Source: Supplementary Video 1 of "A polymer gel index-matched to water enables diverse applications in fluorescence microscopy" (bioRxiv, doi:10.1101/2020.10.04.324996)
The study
The authors test BIO-133, a UV-curable polymer with a refractive index close to that of water, as a material for growing, holding and imaging live cells, fly tissue and worms.

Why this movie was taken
It is part of the live-cell tests. Human U2OS cells, untreated apart from transfection, grew on a 50 µm BIO-133 film and were imaged through it by dual-view light-sheet microscopy (diSPIM). mEmerald-Tomm20 (grey) marks the outer mitochondrial membrane. Images are maximum intensity projections of the two views jointly deconvolved, corrected for drift and bleaching. Left: large lateral view (x', y), with axial views beside it (z', y) and below it (x', z'); z' is the direction normal to the film. Right: magnified lateral and axial views of the red rectangle (upper pair) and yellow rectangle (lower pair). 50 volumes, 3 s apart; printed clock 0 to 147 s. Scale bars 10 µm (left) and 2 µm (right).

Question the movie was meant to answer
Can individual mitochondria be followed through the polymer layer in lateral and axial views, and what, if anything, do they do over this time?

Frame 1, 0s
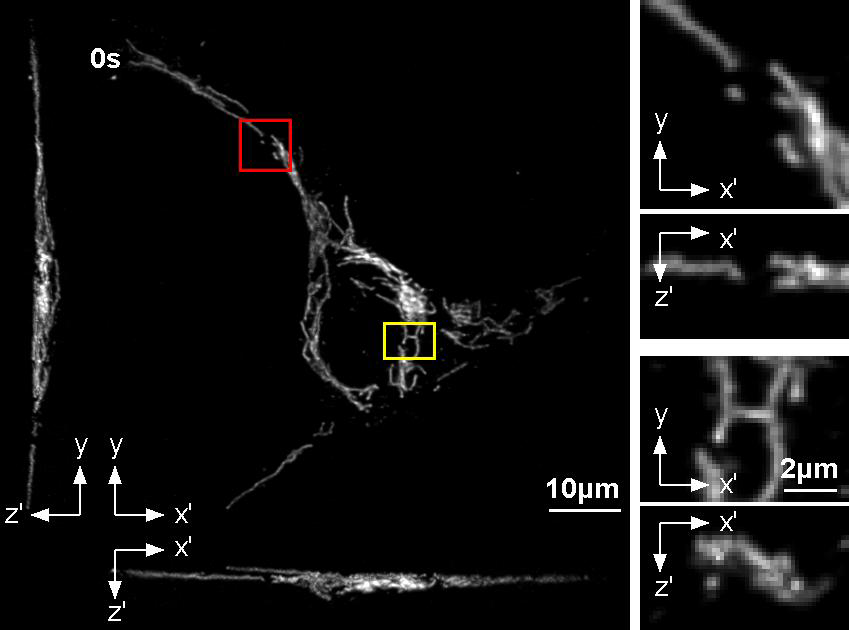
This flattened U2OS cell carries its mitochondria as a branching set of tubules, outlined here by mEmerald-Tomm20, a receptor subunit of the protein import complex in the outer membrane. In cells like this, kinesin and dynein haul mitochondria along microtubules, while mitofusins and OPA1 fuse them and Drp1, often at ER contacts, divides them. The balance sets network shape and lets mitochondria share contents. Tomm20 reports only the outer membrane, so it cannot show membrane potential or matrix mixing.

At the start the network looks healthy: most mitochondria are long, thin tubules rather than swollen or fragmented. They crowd around an unlabelled oval that is probably the nucleus and run in narrow files into the cell's extensions, probably along microtubule bundles. The axial views show the cell thickest around this central region and very thin in its arms.

Two sites will test whether single organelles can be followed. In one arm, a tubule tip faces a mitochondrial bundle across a gap, with a small separate fragment near the tip. Beside the nucleus, a short bridge joins two tubules into an H; the signal slopes through depth, fitting a real connection, though a single time point cannot exclude overlap. Whether these mitochondria will fuse, divide or simply move is still open.

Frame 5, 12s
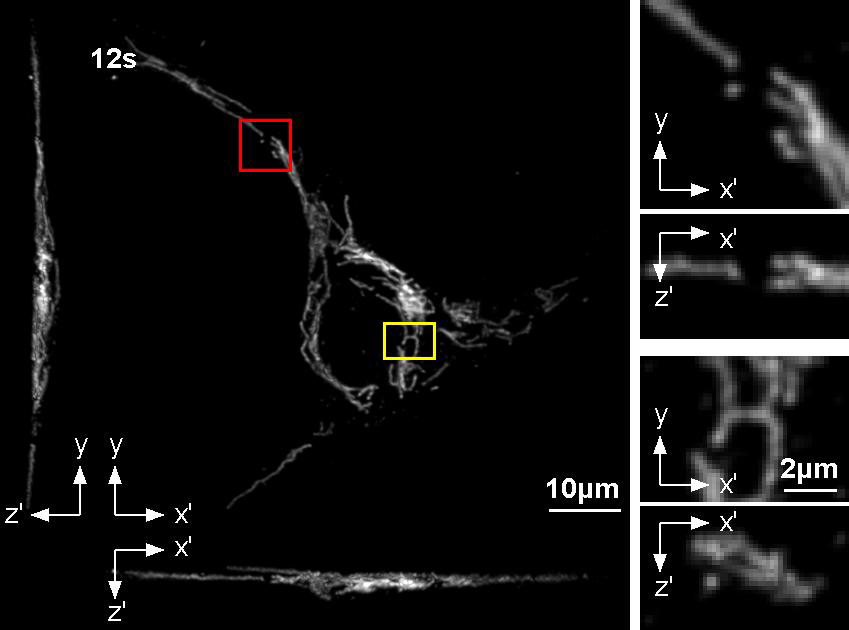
Most mitochondria only flex and shift by fractions of a micrometre over these 12 seconds, but one is clearly transported. A solitary tubule about 5 µm long, beyond the H toward the cell margin, moves as a whole by about 2 µm toward the perinuclear network in the first 6 s and has stalled by 12 s. At roughly 0.35 µm/s, with both ends moving together, this suits a motor-driven run, probably by dynein.

The H beside the nucleus strengthens the case for a real junction: its bridge persists in every volume while the two tubules bend, and both ends stay attached as the limb below one junction curves into the bridge. Two mitochondria that merely crossed in projection would be expected to slide apart more readily, though a stable tether cannot be excluded. This limb's free tip still stops short of the mitochondrion below it.

In the arm, the tubule tip and the small fragment remain separate and nearly in place, while the facing bundle loosens into more distinct prongs. The gap stays open in both lateral and axial views. A run like that of the solitary tubule would have carried the tip visibly across it, so these ends are probably paused or tethered, with small motor or cytoskeletal forces jostling them.

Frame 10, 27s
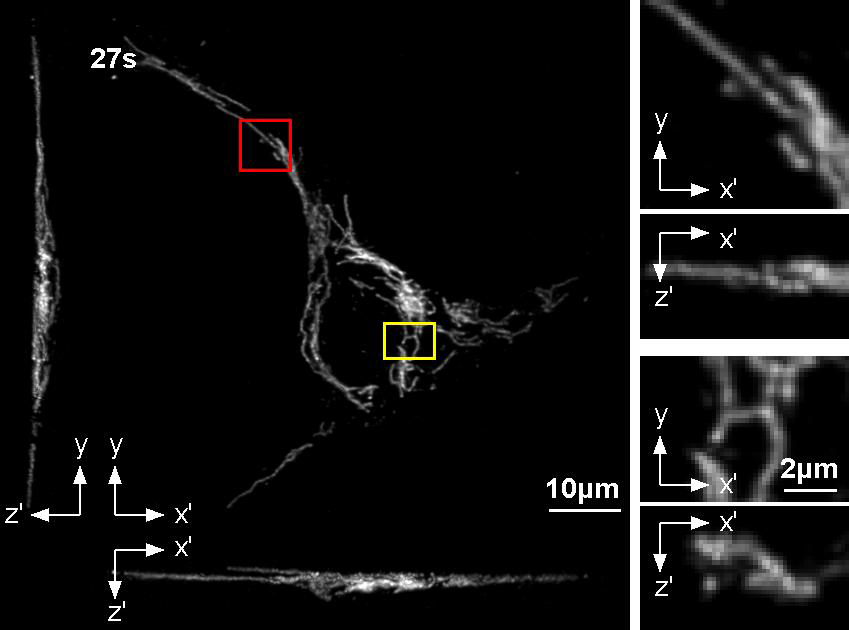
The tubule in the arm ends its pause and extends toward the facing bundle, closing the gap. It barely moves until 15 s, covers roughly a micrometre by 18 s, and by 21 s lies against the prongs, where it stays. About 0.3 µm/s in one direction suits a motor pulling along a microtubule, probably dynein because the tip heads toward the cell body, though microtubule polarity is not visible. Any earlier tether was therefore brief. The small fragment stays behind, beside the advancing tubule, so the arm as a whole did not simply shift.

The gap closes in the axial view too, so the tubule and bundle meet at a similar depth. This brings the membranes close enough for mitofusins to tether them, but fusion remains unproven: Tomm20 cannot distinguish docking or side-by-side sliding from a shared membrane.

Beside the nucleus, the H's bridge persists and keeps bending, and the limb's free tip still shows a narrow gap from its neighbour.

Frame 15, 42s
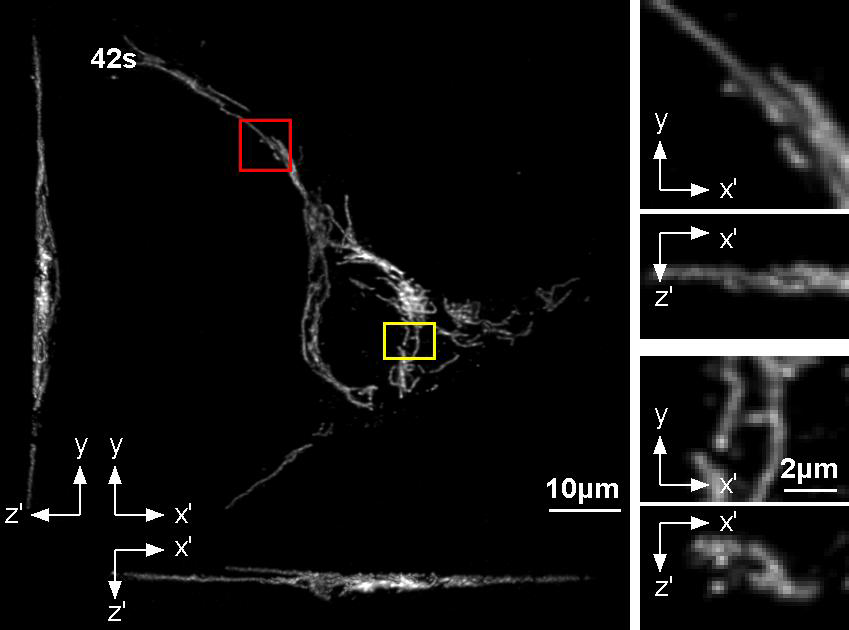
The bridge of the H thins abruptly at its left-hand junction, without clearly breaking. From 27 to 39 s it spans the two tubules at about three quarters of their brightness or more, while the limb below the left-hand junction gradually lines up with the limb above. By 42 s the link has dropped to about half the brightness of the tubules, beside a brighter stub rooted on the right-hand tubule, and the left-hand tubule is straighter. The axial view dims at the same place, so this is probably not just a change of overlap in projection.

A narrowing at one end would fit Drp1 beginning to constrict the membrane at a junction, or tension stretching it into a thin neck, but neither Drp1 nor ER is labelled. A gap too narrow to resolve, from fission or from release of a tether, could leave the same residual signal.

In the arm, the advanced tubule stays against the bundle and the two blend further, while the small fragment remains behind. Lasting contact makes docking or fusion plausible, but does not prove fusion.

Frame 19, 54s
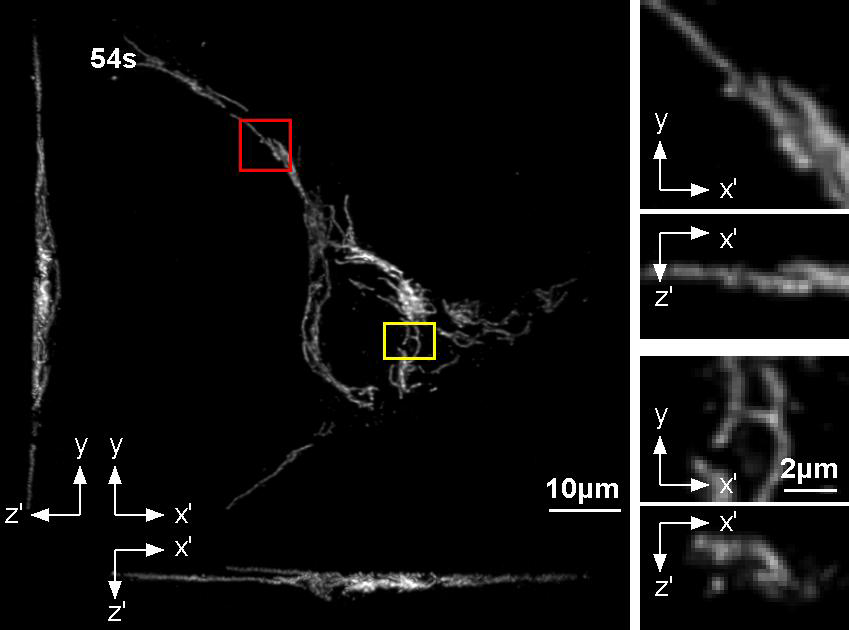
The bridge of the H stays thin without severing. Its stub remains rooted on the right-hand tubule, and the link to the left-hand tubule holds at about half the tubules' brightness from 42 to 51 s, then strengthens a little by 54 s. The left-hand tubule remains bent at that junction, as if held there. A thin membrane neck would explain this most simply, but a tether, or a stub hovering across a gap too narrow to resolve, would look similar.

A new separation begins on the right-hand tubule. Its upper limb runs without interruption into the mitochondria above until 48 s, but the signal between them weakens at 51 s and is down to about a third of the limb's brightness by 54 s. This could be an early fission or the loosening of a contact. The left-hand limb's free tip remains separate from its neighbour.

In the arm, the advanced tubule stays close to the bundle, but the prongs separate more clearly and its contact narrows beside the small fragment. The earlier blending was therefore probably partly overlap, which favours docking or sliding over proven fusion. A short rod-like mitochondrion alongside the bundle, previously mostly separate, joins the neighbouring strand from 45 s.

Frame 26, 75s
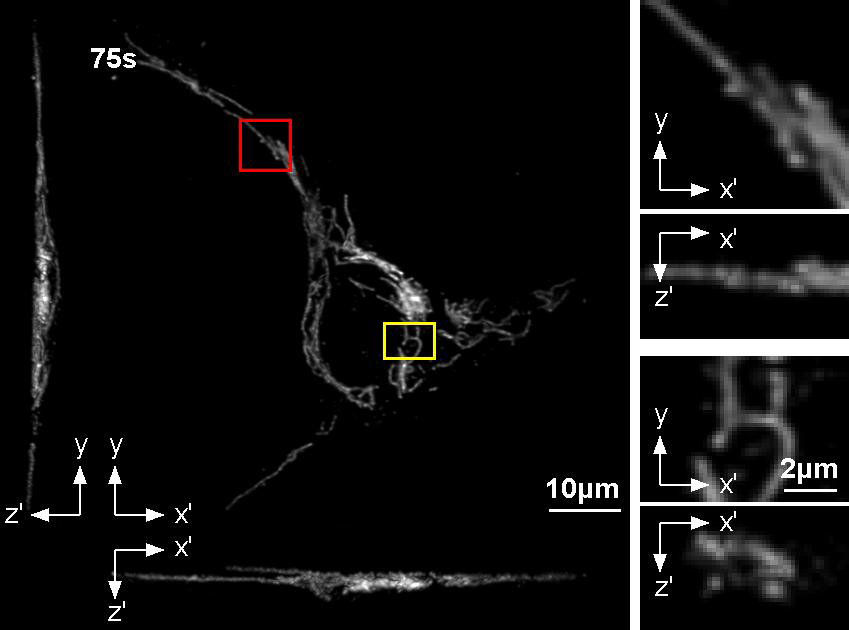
The upper limb of the right-hand tubule separates from the mitochondria above it. By 57 s it has a rounded free end facing a dark gap, and it stays apart through 75 s. The connection is lost in a projection through the full depth, so the limb has not simply left focus; fission is plausible, but the end of a docking or overlap contact would look alike. The limb also becomes beaded around 66 s and dims where it meets the arch formed by the bridge and lower limb, from unevenly distributed Tomm20 or a second constriction.

The bridge of the H stays rooted on the right-hand tubule while its link to the left-hand one weakens and returns. It is faintest at 57 and 69 s, at about 40% of the tubules' brightness, with firmer signal at 63 s and again at 72 and 75 s. Repeated weakening at the same spot, without the stub retracting, favours a thin neck or persistent tether over separate rounds of fission and fusion. The left-hand limb's free tip still has not joined its neighbour.

In the arm, the advanced tubule remains against the bundle while nearby prongs rearrange, which supports stable docking. The small fragment has not moved, but the gap between it and the tubule fills in by about 63 s, so it now projects from the tubule's side like a hook.

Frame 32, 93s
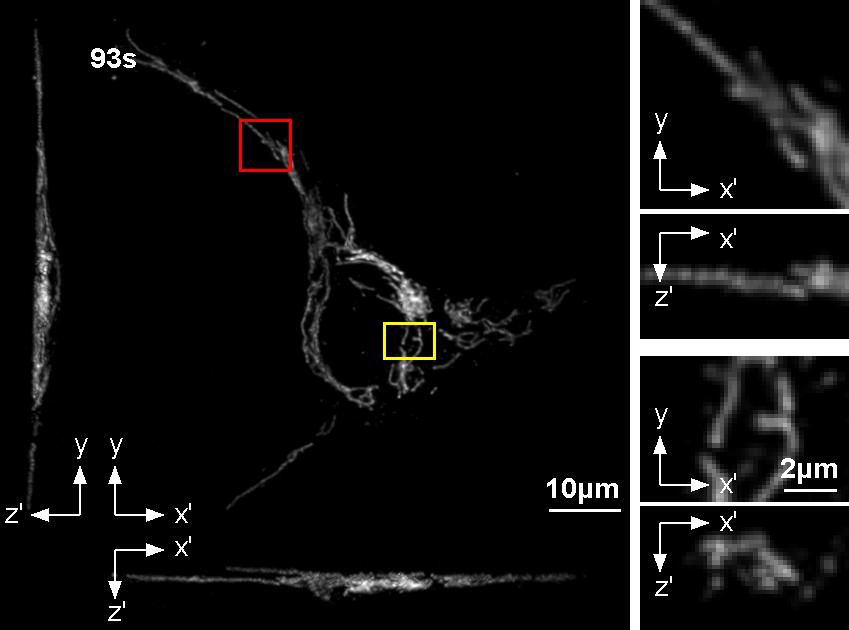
The bridge of the H breaks fully for the first time, at its left-hand junction, and fission is now plausible. Its link fades from about 70% of the tubules' brightness at 78 s to about half at 90 s, then drops almost to background at 93 s, leaving a gap of roughly 0.6 µm beside a short, blunt stub on the right-hand tubule. Progressive thinning followed by loss within one 3 s step fits a neck finally severed; in U2OS and other cells, pulling on thin mitochondrial tubules promotes Drp1-dependent fission (PMC10998583). A released tether would look similar. The left-hand tubule was already nearly straight at 90 s with the bridge attached, so its shape does not show recoil.

The right-hand tubule's upper limb keeps its free upper end. Its junction with the arch stays dim through much of this interval but is continuous and brighter at 93 s, so a second constriction there looks doubtful. The left-hand tubule's free tip now points at its neighbour, still unjoined.

In the arm, the bundle splays into clearer prongs, and a thin spur rises from the strand beside the advanced tubule from about 78 s. The tubule stays against that strand, consistent with docking.

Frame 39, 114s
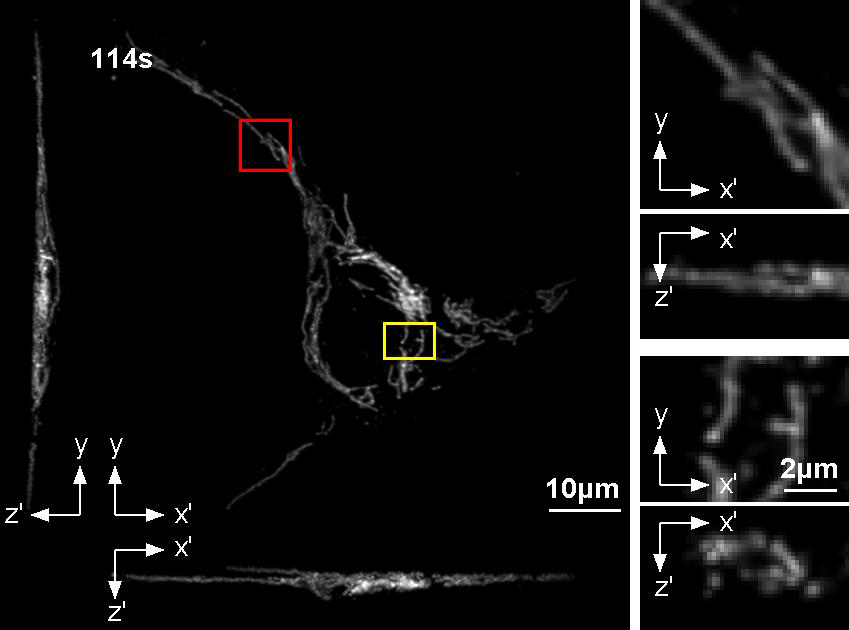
The H beside the nucleus stays apart for more than 20 s, the first lasting break of its bridge, which strengthens the case for fission at the left-hand junction. The stub remains rooted on the right-hand tubule and its link signal is at background from 96 to 114 s. The gap widens from about 0.6 to roughly 1 µm by 96-99 s, as the right-hand tubule moves about 0.3-0.5 µm away from the left-hand one. That shift suggests the bridge had been under some tension, although a motor acting on this tubule alone could also move it. Tomm20 still cannot exclude a lost tether. The left-hand tubule bends again without any link to the stub, so its earlier bending was not by itself proof of attachment. Its free tip remains separate from the mitochondrion below.

The right-hand tubule's upper limb remains free at its upper end.

In the arm, the outer prong of the bundle extends away from the cell body, advancing about a micrometre between 102 and 105 s, which would suit kinesin pulling on it. It then runs parallel to the inner strand, with a slit between them in the axial view too. The advanced tubule continues into this inner strand. The short rod parts from the strand between 93 and 105 s and rejoins by 108-111 s, so it behaves like a separate mitochondrion that docks and undocks.

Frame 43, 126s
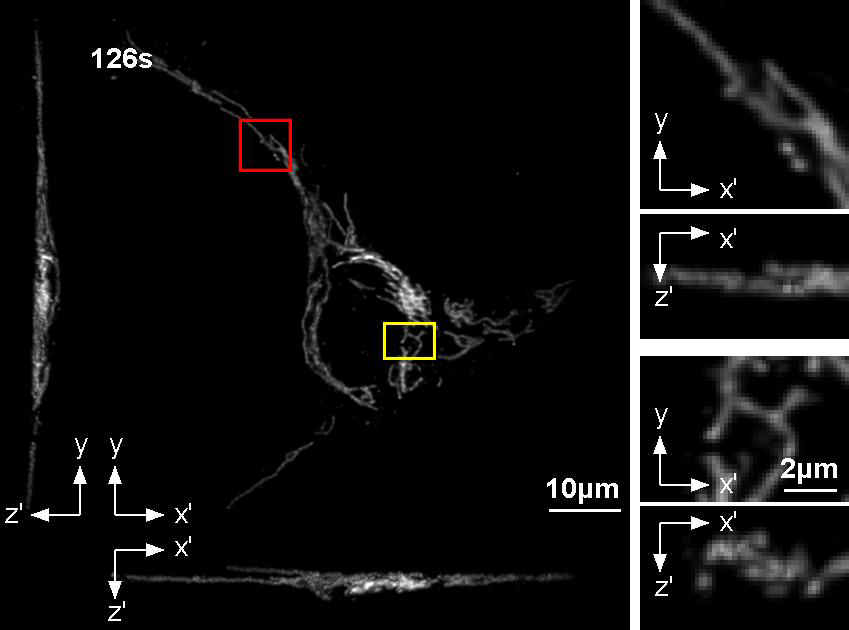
The bridge of the H forms again, most likely because the stub reached the left-hand tubule and docked or fused. Faint signal enters the gap at 117 s, including a spot beside the left-hand tubule; a weak strand nearly closes it by 120 s, and it is clearly joined at 123 and 126 s. The axial view also shows signal filling in between them. Closing about a micrometre in 6 to 9 s, or 0.1-0.15 µm/s, is compatible with motor-driven extension along a microtubule. The right-hand junction is then drawn toward the left-hand tubule, kinking into a Y as its upper limb tilts away, so the new link probably bears tension. After more than 20 s apart, fission followed by re-fusion is plausible, but an undetected tether remains possible. The left-hand limb's tip is still unjoined.

In the arm, the short rod separates again from the inner strand by 126 s and its signal concentrates into two spots. Because it has parted and rejoined before, undocking explains this better than a new fission, though a constriction within the rod is possible. The advanced tubule still runs into the inner strand, which itself continues into the base of the bundle beside the outer prong.

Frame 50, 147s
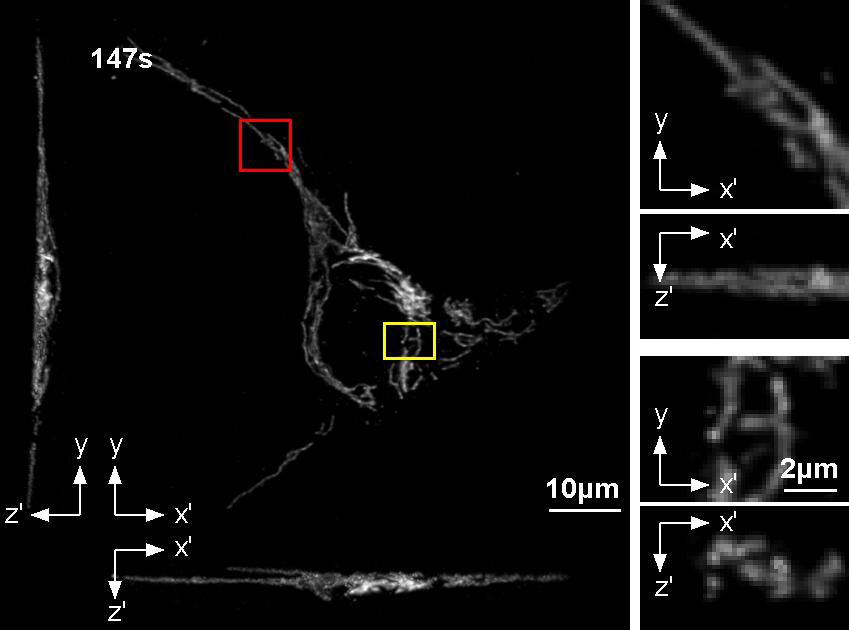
The bridge of the H weakens sharply again, so its full-strength reunion was short-lived. It spans strongly through 135 s, falls at 138 s to about 40% of the tubules' brightness with a narrow notch beside the left-hand tubule, and fades to about 30% by 144 and 147 s. Unlike the long break before it, the signal never reaches background, so the stub hovers at the left-hand tubule by a faint link or a gap too narrow to resolve. Repeated contact near one site is compatible with a reversible tether or a very thin neck as well as with brief fusion and fission. The right-hand tubule straightens its Y-shaped kink by 141 s, after the link weakens, which supports tension across it. The left-hand limb's tip never joins its neighbour.

In the arm, the two spots of the short rod draw together and touch the inner strand again around 135-138 s, then the contact dims. That is one more cycle of docking and release, with no sign that the rod has divided. The advanced tubule stays against the inner strand, about two minutes after first contact: lasting contact, with fusion unproven.

Individual mitochondria could thus be followed through the film, but Tomm20 cannot show whether they shared contents.

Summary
This U2OS cell keeps its mitochondria as a tubular network, marked by Tomm20 on the outer membrane. In other cells, motors move mitochondria along microtubules, mitofusins and OPA1 fuse them, and Drp1 divides them. Here, most of the network held its shape for 147 s, without general swelling or fragmentation, while individual mitochondria moved and remodelled. A solitary tubule near the margin ran about 2 µm toward the perinuclear network in the first 6 s, then stalled.

In one arm, a tubule paused until about 15 s, then advanced toward the cell body, covering roughly a micrometre by 18 s. It met the facing bundle by 21 s and stayed against it to the end. A stationary fragment became joined to its side by about 63 s, a short rod docked and undocked repeatedly, and an outer prong extended about a micrometre outward at 102-105 s.

Beside the nucleus, an H-shaped junction was firm until 39 s. Its link then fluctuated between about 40 and 70% of the tubules' brightness from 42 to 90 s without disappearing, broke fully at 93 s, stayed open through 114 s, rejoined by 123 s and faded again from 138 s. The right-hand tubule's upper limb parted from the mitochondria above by 57 s and stayed apart to the end. Fission and fusion are plausible, but tethering, docking or an unresolved thin neck could explain the same changes.

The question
The movie answers the first part clearly for favourably placed mitochondria: single tubules could be followed through the polymer film. The arm shows this best, its gap open at 0 s and closed at 27 s in both lateral and axial views. Crowded bundles were harder to separate, and the H's axial view was less decisive. Distances are good to about 15%, because the two scale bars do not agree exactly.

What the mitochondria do is answered only partly. They bend, travel, make lasting contact, separate and rejoin (H at 0, 75, 114, 126 and 147 s). The 93-114 s gap and the upper limb's separation are the best candidates for fission, and the arm contact and the 123 s rejoining for fusion. None is proven, because Tomm20 does not report matrix continuity. Late faint links are less certain as the signal becomes noisier. Without a film-free comparison, the movie cannot show that the film left behaviour unchanged.

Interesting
First, the H's bridge thins, severs and reconnects near the same site. This could mark a thin neck, a tether or a favoured fission-fusion site; paired fission and fusion events are common in HeLa cells (PMC3359327). I am confident of the full break and the reunion, but not of the mechanism. Matrix photoactivation with labelled Drp1 and ER, imaged faster and at higher resolution, would test it.

Second, the bridge seems to bear tension: after the 93 s break the right-hand tubule moves 0.3-0.5 µm away, the reunion kinks it into a Y, and the kink relaxes once the link weakens. Pulling forces are known to promote mitochondrial fission (PMC10998583). Confidence is moderate, since motors could move each tubule independently. Laser-cutting the bridge and measuring recoil, with and without microtubule depolymerisation, would test this.

Third, the tip of the outermost tubule in the extension on the nucleus's H-bearing side lies about 2 µm closer to the cell body at 147 s than at 0 s, with most of the change after 75 s, while the far tip of another arm stays put. This could be dynein transport, shortening of that tubule or retraction of the extension. Confidence is moderate for the shift and low for the cause. Membrane and microtubule markers would separate these explanations.

